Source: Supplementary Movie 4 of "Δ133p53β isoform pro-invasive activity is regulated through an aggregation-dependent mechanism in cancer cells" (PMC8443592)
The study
The authors study Δ133p53β, a shortened form of the p53 protein, in cultured human cancer cell lines and tumour samples. They ask how its activity is regulated, and how protein partners, including members of the related p63 family, bear on cell migration and invasion.

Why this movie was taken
It is the mock-transfected control in a set of six movies (4-9) of MCF-7 human breast cancer cells. The other movies show cells transfected with EGFP-tagged Δ133p53β, ΔNp63α or ΔNp63γ, alone or in combination. Here no test protein is expressed. It is a single-panel, greyscale, differential interference contrast (DIC) movie with no fluorescent marker; grey levels reflect optical relief, not the amount of any protein. It covers 4-20 h after transfection. The methods give one image every 10 min for time-lapse imaging; the file has 100 frames. No clock, label or scale bar is visible in the frames seen.

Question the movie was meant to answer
What do the shape, arrangement and movement of mock-transfected MCF-7 cells look like over this period, as a reference for the transfected cells?

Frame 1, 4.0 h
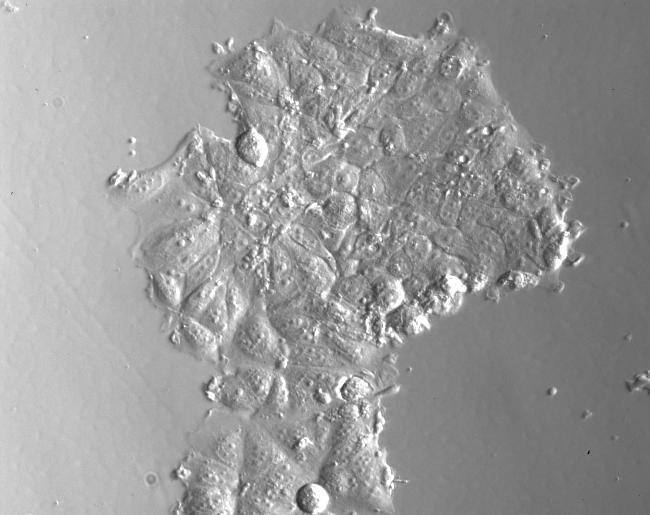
These MCF-7 cells are holding together as an epithelial sheet, with almost every cell in the field belonging to one island that narrows to a waist before a lower group. The line comes from a luminal breast cancer and is known to keep E-cadherin junctions and wild-type p53. Such junctions couple the actin cortex of neighbouring cells, so a cell usually moves only as far as its neighbours allow, while cells at the free border can extend actin-driven lamellae.

Inside the island the cells are spread and closely apposed, with nuclei and prominent nucleoli visible in many of them. Thin, flat margins reach onto the bare substrate, mostly on the left side, and some border stretches curve smoothly inward between anchored points, as expected of an edge under tension, though one frame cannot show whether it advances. A few cells are rounded, including a smooth sphere in the lower group; they could be entering mitosis, loosely attached or dying. Rough, refractile clumps along the lower right border are probably piled or damaged cells and debris, perhaps partly from transfection stress.

With no test protein expressed, the coming hours set the baseline: how much these cells protrude, rearrange, divide or leave the island unaided.

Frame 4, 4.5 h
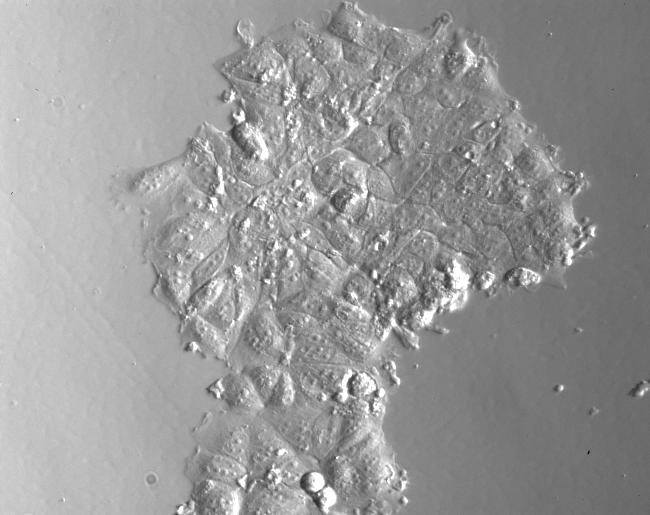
The sheet is proliferating, and two of the rounded cells noted earlier now prove to be mitotic. The cell in the upper left notch cleaves into two touching spheres within about 10 minutes. By 4.5 h its daughters have lost that spherical outline and lie pressed together against the border, probably starting to re-adhere. The sphere in the lower group stays round until about 4.3 h, then appears as two smaller spheres. In each, an actomyosin ring presumably pinched the cell after anaphase. A third cell, inside the island, rounds up by 4.2 h and shows a band across its middle at 4.3 h. It is still a single body at 4.5 h, so the band is more likely a metaphase plate than a cleavage furrow.

At the left tip, the outermost cell holds its position once the drift of the field is allowed for, while the fragments at its end break up, probably loose debris or remnants of an earlier retraction. The island otherwise keeps its outline, and no cell visibly leaves it.

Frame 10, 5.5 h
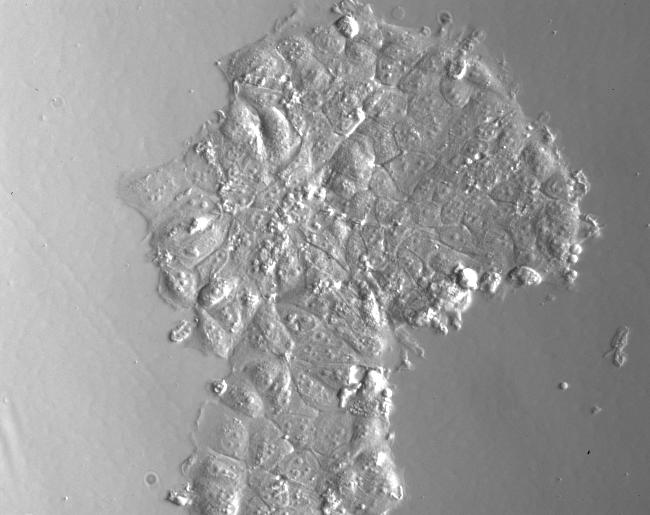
The sheet absorbs its new daughters while its free border protrudes at the left tip. The rounded cell inside the island, with its probable metaphase plate, stays a single body until about 4.8 h and appears as two plump daughters by 5.0 h. Within half an hour these daughters lose their steep relief and sit flush with their neighbours, and the lower pair also flattens into the sheet. Probably mitotic cortical tension falls as substrate adhesions rebuild, while retained cell-cell junctions keep the daughters in place.

The outermost cell at the left tip spreads a broad, thin lamella by 5.0 h that ends in a point at 5.5 h, presumably through actin assembly. In the upper left notch, the two daughters sink toward the sheet by about 5.0 h, but by 5.5 h two plump cells stand side by side there. They could be those daughters swelling again, or one daughter beside an older neighbour, since a broad flat cell lay where the inner one now stands. A cell at the upper border is rounding, either entering mitosis or losing adhesion. No attached cell clearly migrates away.

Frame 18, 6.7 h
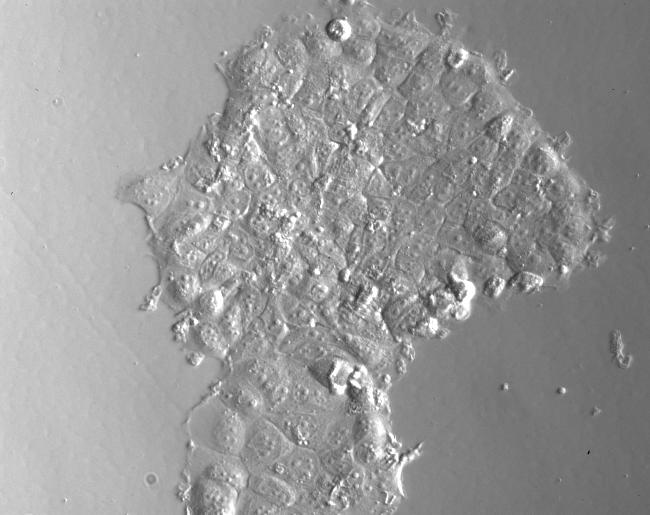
The sheet keeps proliferating from within, and one cell near its centre runs through the whole rounding cycle. It domes up by 5.6 h, is a compact sphere by 6.1 h, shows two lobes at 6.3 h and lies nearly flush by 6.6 h. Rounding presumably reflects loosened substrate adhesion plus rising cortical tension and osmotic pressure, making room for the spindle. Two cells near the left border also swell and flatten again. One bulges around 5.9 h and probably divides, though its daughters are not cleanly resolved; the other is a sphere at 6.3 h and two bodies by 6.4 h, so it did divide. Near the upper left border another cell rounds smoothly at 6.1-6.3 h and is almost level by 6.6 h, perhaps also a division.

Of the two plump cells in the upper left notch, the inner one flattens by 5.9 h while the border one stays raised past 6.1 h, so whether they are sisters remains unsettled. The rounded cell at the upper border stays spherical without cleaving, so delayed mitosis or lost adhesion both remain possible.

At the left side of the waist, a thin lamella fills out the notch, probably through actin-driven spreading. The island still holds together, with no cell clearly migrating away.

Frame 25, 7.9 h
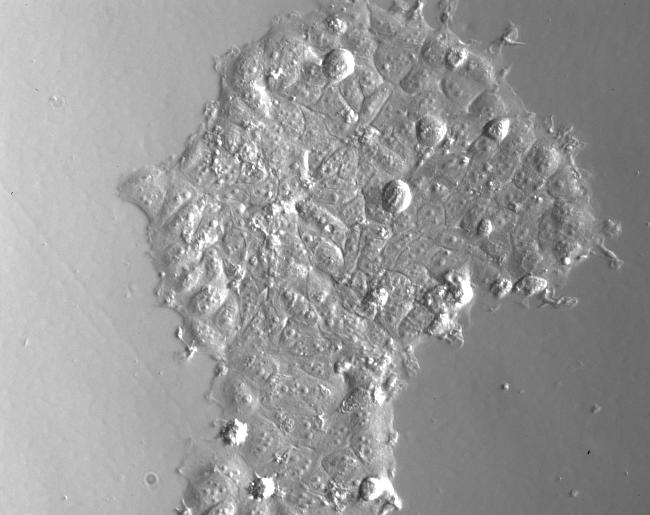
The island is now losing cells as well as gaining them. In the lower group, a spread cell at the left margin and a flat cell deeper inside both contract abruptly by 7.6 h and become small, knobbly clumps by 7.9 h. Unlike the smooth mitotic spheres, this shrinkage and blebbing suggests cell death, perhaps apoptosis. In other cells, caspase cleavage of ROCK1 drives such contraction and blebbing (PMC8087448). MCF-7 cells lack caspase-3 (PMC2376174), so another caspase or a different death route would have to act here, and no marker reports it. The left margin gives up its thin lamella as that cell collapses. A cell at the right border of the lower group rounds by 7.4 h, then becomes irregular without resolving into daughters, so its fate is unclear. The long-rounded cell at the upper border shrivels by 7.1 h, making death likelier than delayed mitosis.

Meanwhile, in the right half of the island a granular cell bulges at 6.9 h and appears as two bodies by 7.1 h, probably dividing. Three interior cells round up smoothly. The central one domes at 7.2 h and by 7.9 h shows a transverse band, probably a metaphase plate; none has cleaved. Transfection stress could contribute to the deaths, but their cause is not visible. No cell clearly migrates away.

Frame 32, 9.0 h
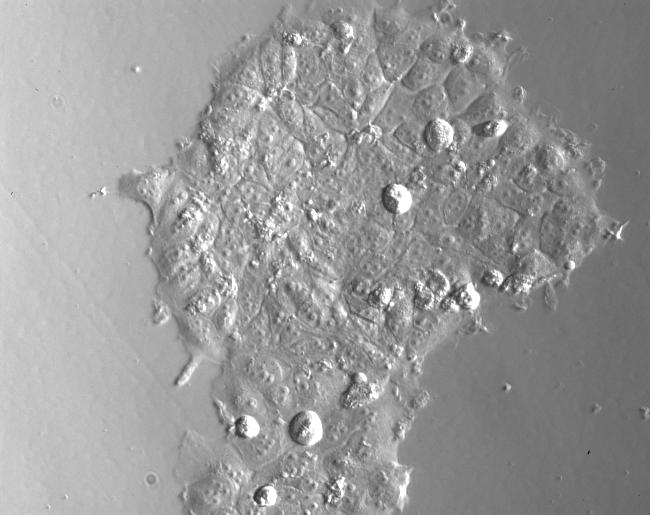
The sheet is still cycling, but its mitotic cells now progress at unequal speeds. The rounded cell near the upper border stays spherical until 8.2 h, has cleaved into two bodies by 8.4 h, and settles among its neighbours by 8.7 h. The central cell keeps its rounded form and internal band for most of the hour without cleaving, unlike the earlier central cell that finished sooner. A spindle checkpoint delay, which blocks anaphase until kinetochores attach, would explain this, but so might damage. The rounded cell in the upper right also remains whole. In the lower group, a flat cell domes at 8.7-8.8 h and is a large sphere by 9.0 h, probably entering mitosis.

The two blebbing cells become smoother, compact balls. One is briefly drawn out into a thick spindle around 8.4 h before it rounds up again; neither regains a flat, spread form, which strengthens the case for death. The rounded cell at the right border of the lower group loses its steep relief by about 8.2-8.5 h, so re-spreading or division now seems likelier than death. The island stays cohesive, with no clear migration away.

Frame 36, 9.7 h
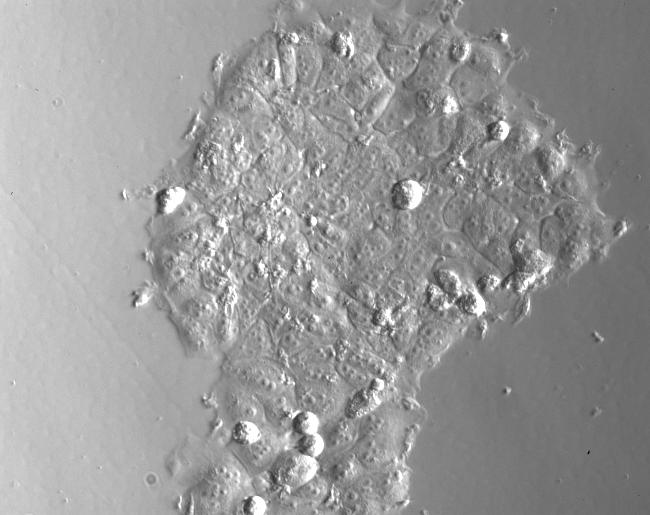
The sheet completes two more divisions while one cell is held in mitosis. The rounded cell in the upper right cleaves by 9.2 h, and its daughters lose much of their relief over the next half hour. The large sphere in the lower group stays whole through 9.5 h and is two touching spheres by 9.7 h, confirming that it had entered mitosis; from doming to cleavage took just under an hour. The flat cell beside it swells at 9.5–9.7 h and is probably rounding up next.

The central cell, rounded since about 7.2 h, has still not cleaved. With neighbours finishing normally, its delay looks specific to that cell, such as a sustained spindle checkpoint or damage, rather than a general condition of the culture.

The outermost cell at the left tip narrows, turns knobbly by 9.5 h and is a compact, irregular body by 9.7 h, leaving fragments behind. Its uneven surface favours early death over mitotic rounding, but both remain possible. The two presumed dead cells do not re-spread, and no attached cell migrates away.

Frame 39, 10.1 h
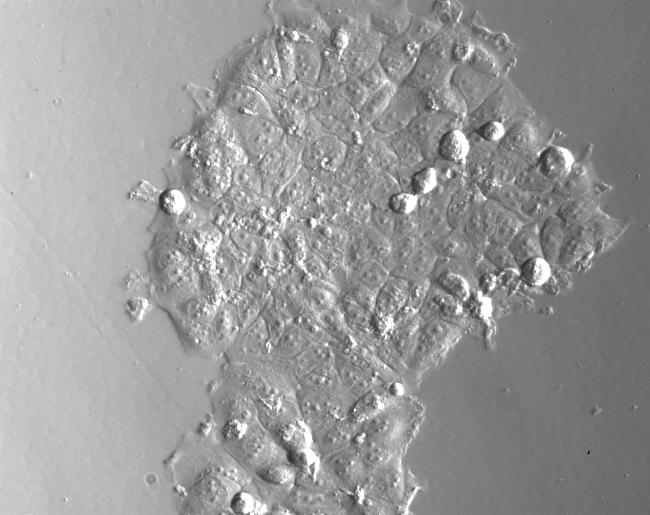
The long-delayed central cell finally divides. It remains one sphere through 10.0 h and is two touching bodies by 10.1 h, nearly three hours after it domed up. A prolonged spindle checkpoint, eventually satisfied, now explains the delay better than terminal damage, though normal chromosome segregation cannot be judged here.

In the lower group, the swelling cell next to the recent daughters is fully domed at 9.8 h and has apparently cleaved by 10.0 h. The earlier daughters are already losing their spherical shape, probably as adhesion resumes. Three more cells on the right side of the island round up smoothly between 9.8 and 10.0 h, probably entering mitosis.

The left-tip cell changes from knobbly to a smoother sphere, with fragments left outside it. That weakens the case for early death and makes mitotic rounding more plausible. The sheet stays cohesive, with no attached cell migrating away.

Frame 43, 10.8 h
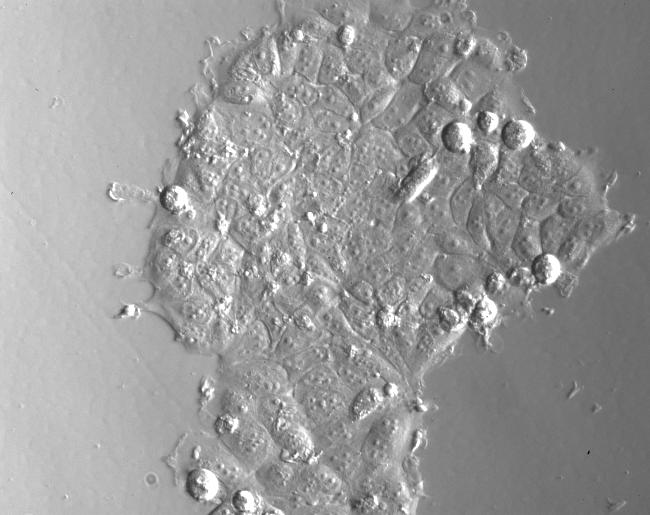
The sheet keeps turning over cells through mitosis, and neighbours enter and leave it at different times. The rounded cell at the right border cleaves by 10.3 h, and its daughters have already flattened by 10.5 h. This confirms mitosis for one of the three cells that rounded earlier. A spread cell beside it domes at 10.3 h and is a sphere by 10.5 h. Another at the left margin of the lower group rounds between 10.5 and 10.8 h, probably entering mitosis too. The other two earlier-rounded cells stay whole, within the range already seen here.

The central pair, after its long delay, does not settle flush as quickly. Its two spheres press into one elongated, ridged body by 10.5 h, and no cleft is clear at 10.8 h. Daughters re-adhering along their shared face would explain this, but furrow regression, giving a binucleate cell, cannot be excluded.

The left-tip sphere has not cleaved and carries small bulges by 10.8 h, so its fate stays open. No attached cell clearly migrates away.

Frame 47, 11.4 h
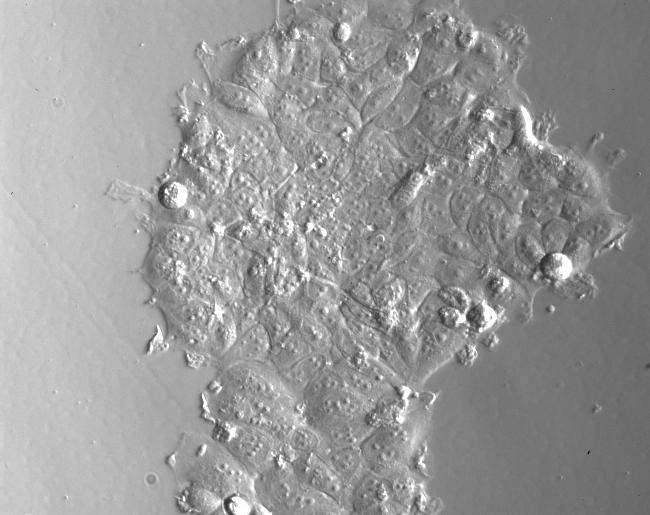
The sheet finishes a cluster of divisions, and its daughters rejoin their neighbours quickly. Of the two large spheres in the upper right, the inner one cleaves by 10.9 h and its daughters have largely flattened by 11.1 h. The one at the border cleaves by 11.3 h; by 11.4 h its two spheres have become a curved ridge along the edge, probably as daughters re-spread against each other and the sheet. The rounded cell at the left margin of the lower group also divides by 11.1 h and loses its spherical daughters by 11.3 h. All three are now confirmed as mitotic.

The central body sinks steadily toward the level of its neighbours but still shows no clear cleft. It is re-adhering, though whether as two daughters or one binucleate cell remains unresolved.

The lower right border sphere and the left-tip sphere stay whole; the latter's long rounding suits delayed mitosis or lost adhesion. The island remains cohesive, with no attached cell clearly migrating away.

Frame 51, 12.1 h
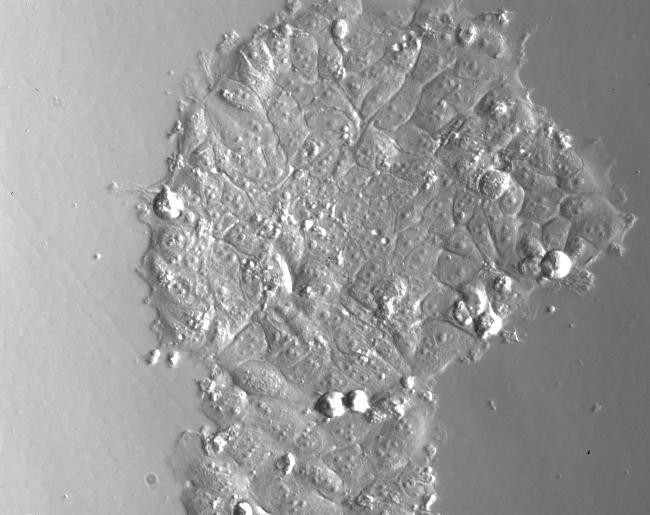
One cell at the waist goes through the fastest rounding and cleavage seen so far. It is nearly level with its neighbours at 11.6 h, domes by 11.8 h, is a sphere at 11.9 h and is two steep, touching bodies by 12.1 h. The paired form fits cytokinesis, probably after a promptly satisfied spindle checkpoint; re-spreading will confirm it, since these bodies look uneven and a dying cell could also fragment.

Other cells seem to be preparing to divide. A cell in the upper right rounds by 11.9 h, an interior cell left of centre bulges against its neighbour, and a broad cell at the left of the waist draws into a raised lens.

The border ridge flattens by 11.6 h, supporting re-spreading daughters, and the central body settles flush, its one-or-two-cell outcome still hidden. The lower right border sphere, now rounded for about two hours, and the left-tip cell remain uncleaved; the latter grows a pointed bulge, so death regains some weight. No attached cell clearly migrates away.

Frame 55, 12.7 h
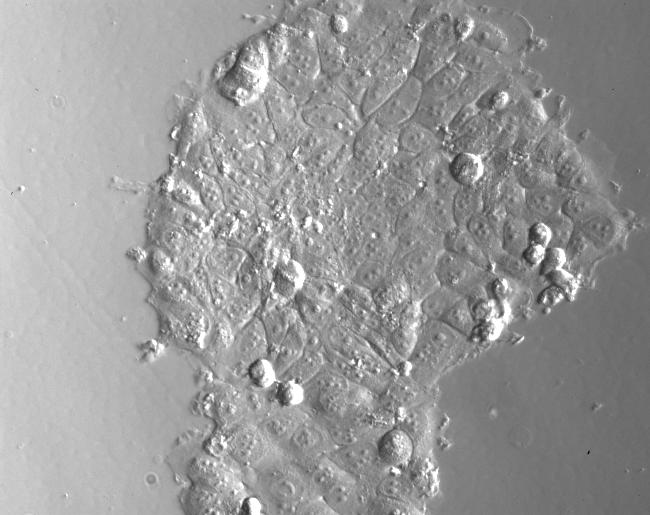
The sheet packs several divisions into just over half an hour, and two suspected mitoses are now confirmed. The paired bodies at the waist lower into broad domes by 12.2 h and are nearly level by 12.6 h, so they were daughters re-adhering rather than a dying cell fragmenting. The lens-shaped cell beside them contracts into a sphere by 12.4 h and is two spheres by 12.7 h.

At the lower right border, the sphere rounded for over two hours becomes a chain of bodies by 12.6 h, probably a late division after a prolonged checkpoint. Its neighbour rounds and apparently cleaves within the same interval. The rounded upper-right cell probably divides by 12.4 h, with an adjacent cell rounding next.

The left-tip sphere is gone by 12.4 h; detachment or abrupt flattening could explain that. Cells at the upper left border heap up, perhaps through rounding or contraction, while the cell left of centre and one in the lower group round without cleaving. No attached cell clearly migrates away.

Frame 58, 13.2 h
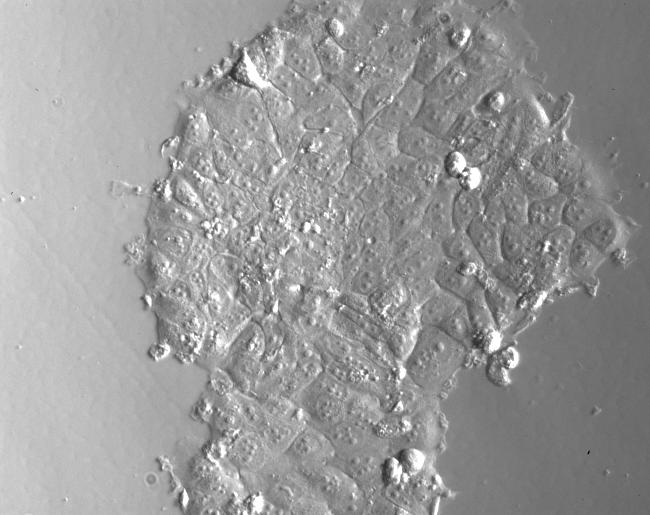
The sheet clears a backlog of mitoses, with three suspected divisions confirmed and earlier daughters re-spreading within 10–20 minutes. The rounded cell left of centre appears as two bodies by 13.1 h and is almost level by 13.2 h. The upper-right sphere and the large lower-group sphere both cleave between 13.1 and 13.2 h. The waist daughters stretch into spindles joined by a thin link at 12.9 h, possibly an intercellular bridge, and settle flush by 13.1 h. The paired bodies at the right border also flatten by 12.9 h, supporting division in both cells.

The heaped cells at the upper left border part ways. The lower one spreads flat again by 13.2 h, so its rounding was reversible, while the other is drawn into a steep, taut triangular peak by 13.1 h that does not sink with it. Strong cortical contraction fits the peak; mitosis or the start of death could both produce it.

At the lower right border, a bilobed body from the refractile clump lies outside the island outline by 13.2 h. Its blur at 13.1 h suggests it is lifted and loosely tethered rather than crawling; whether it will be shed is not yet clear.

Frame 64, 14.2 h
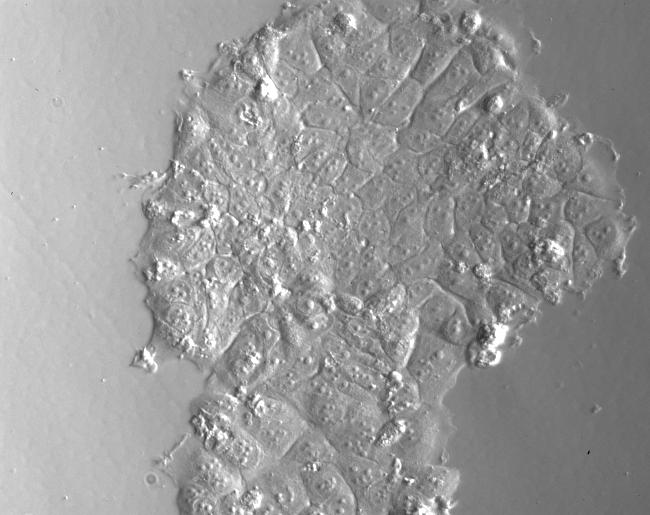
The sheet moves from a burst of division into a lull, as its newest daughters re-spread and its borders become more active. Both pairs of daughters that had just cleaved, in the upper right and the lower group, lose their spherical form by 13.4 h and settle almost flush by 13.5 h. No new smooth mitotic sphere is clear at 14.2 h, so the earlier cluster of divisions was probably chance timing in an unsynchronised population.

The cells on the right side of the waist ruffle between 13.7 and 14.0 h and show a smoother, thin margin by 14.2 h. Near the right tip, a cell extends a broad lamella. Both suggest actin-driven protrusion, which still does not release cells from the island.

The bilobed body swings back against the refractile clump by 13.4 h and stays there, so it is tethered rather than shed. At the upper left border, the triangular peak contracts into a compact, refractile body by 13.4 h, becomes lobed and pitted by 13.5–13.9 h, and shrinks to a small dense clump by 14.2 h. It shows no clear pair of re-spreading daughters, so death or damage is now the likelier reading, though no marker confirms it.

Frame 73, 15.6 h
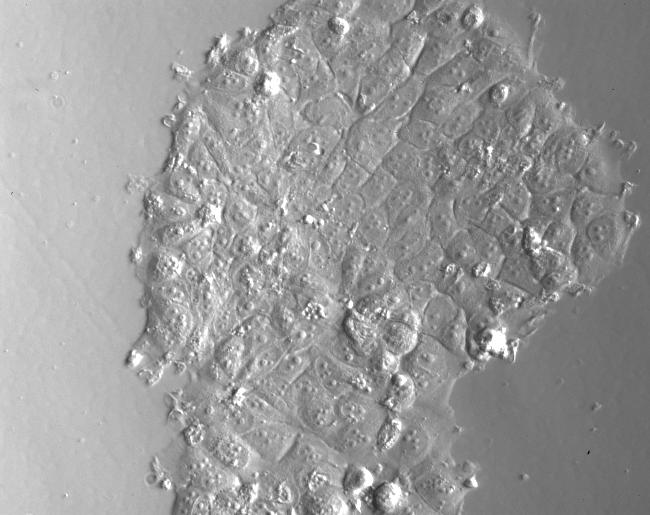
The sheet resumes dividing almost at once, so the lull was brief. In the upper right, a border cell domes by 14.3 h, stands as a steep sphere through 14.7 h, is two touching bodies by 14.8 h and is flattening by 15.0 h. That confirms a quick mitosis, with about half an hour from doming to cleavage. In the lower group, a cell swells at 15.0–15.2 h, rounds up by 15.3 h and has become two smooth spheres by 15.5–15.6 h.

On the right side of the waist, several granular cells draw together into a steep mound by 15.0 h. It stays raised through 15.6 h, when rounded, lobed bodies are distinguishable. The persistence of the whole group suggests actomyosin contraction or crowding more than ordinary mitosis, although one of its cells could be rounding to divide, and extrusion or damage remain possible.

The cells on the left side of the waist extend a thin margin into the notch, and a rough patch at the lower right border becomes broad, nucleated cells, both probably through actin-driven spreading. The island stays cohesive, with no attached cell clearly migrating away.

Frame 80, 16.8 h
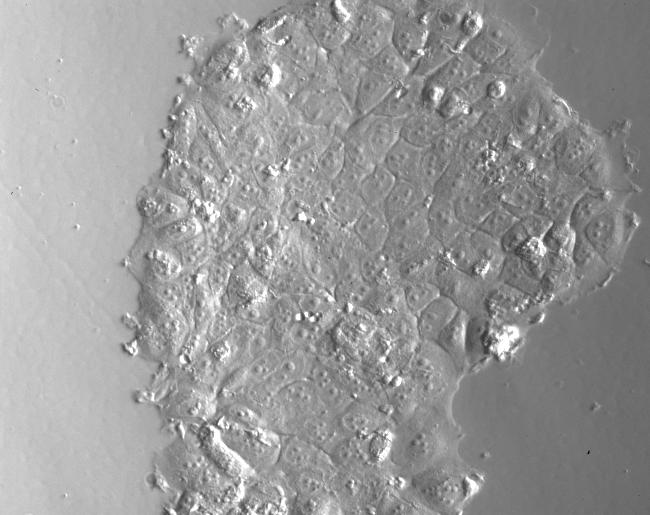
The sheet relaxes the steep mound at the waist, and part of it proves to be a mitosis. Its right-hand lobe becomes a smooth sphere by 16.0 h, is two touching bodies by 16.1 h and is level by 16.3 h, so that cell divided and its daughters re-adhered. The other lobes sink over the same period and remain as a granular patch almost level with the neighbours at 16.8 h. Crowding or temporary actomyosin contraction around a dividing cell now explains the mound better than extrusion, though the rough texture leaves damage possible.

Division continues elsewhere. The two spheres in the lower group collapse into a ridge by 15.8 h and are flush by 16.0 h, which supports their being re-adhering daughters. In the upper right, a cell bulges by 16.0 h, is domed at 16.4 h and appears as two unequal bodies at 16.8 h, probably fresh daughters.

At the left of the lower waist, a broad granular cell narrows by 16.3 h into a steep rod with a tapered end toward the notch, and keeps that shape. Such elongation without rounding suggests cortical tension or squeezing between neighbours rather than mitosis. It stays within the island, and no attached cell clearly migrates away.

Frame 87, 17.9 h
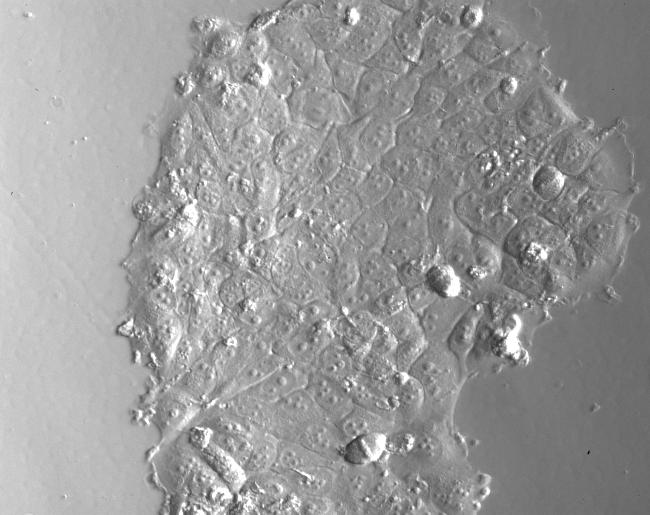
The sheet goes through another wave of division while its borders pull and spread. A granular cell left of the waist's centre is domed at 16.9 h, appears as two bodies by 17.3 h and is nearly flush by 17.6 h. A cell near the right tip divides on the same schedule, a sphere at 17.1 h and two bodies by 17.3 h. In the upper left interior, another cell swells into a smooth dome at 17.3–17.4 h and is flat again by 17.7 h; this may be a rapid mitosis, but its daughters are not resolved. The unequal upper-right bodies have already sunk by 17.1 h, supporting their being daughters.

By 17.9 h, a cell toward the right tip has rounded smoothly, probably entering mitosis, and a lower-group cell shows a sharp dividing line that suggests cleavage. A steep, two-toned body right of centre may be dividing too.

At the left of the waist, cells send a process toward the border by 17.1 h. It becomes a straight ridge with folds running into the sheet, as expected if actomyosin tension passes through anchored junctions. The rod-shaped cell beside it persists but looks blunter. At the right tip, a thin lamella fills the gap between border points, probably through actin assembly. No attached cell clearly migrates away.

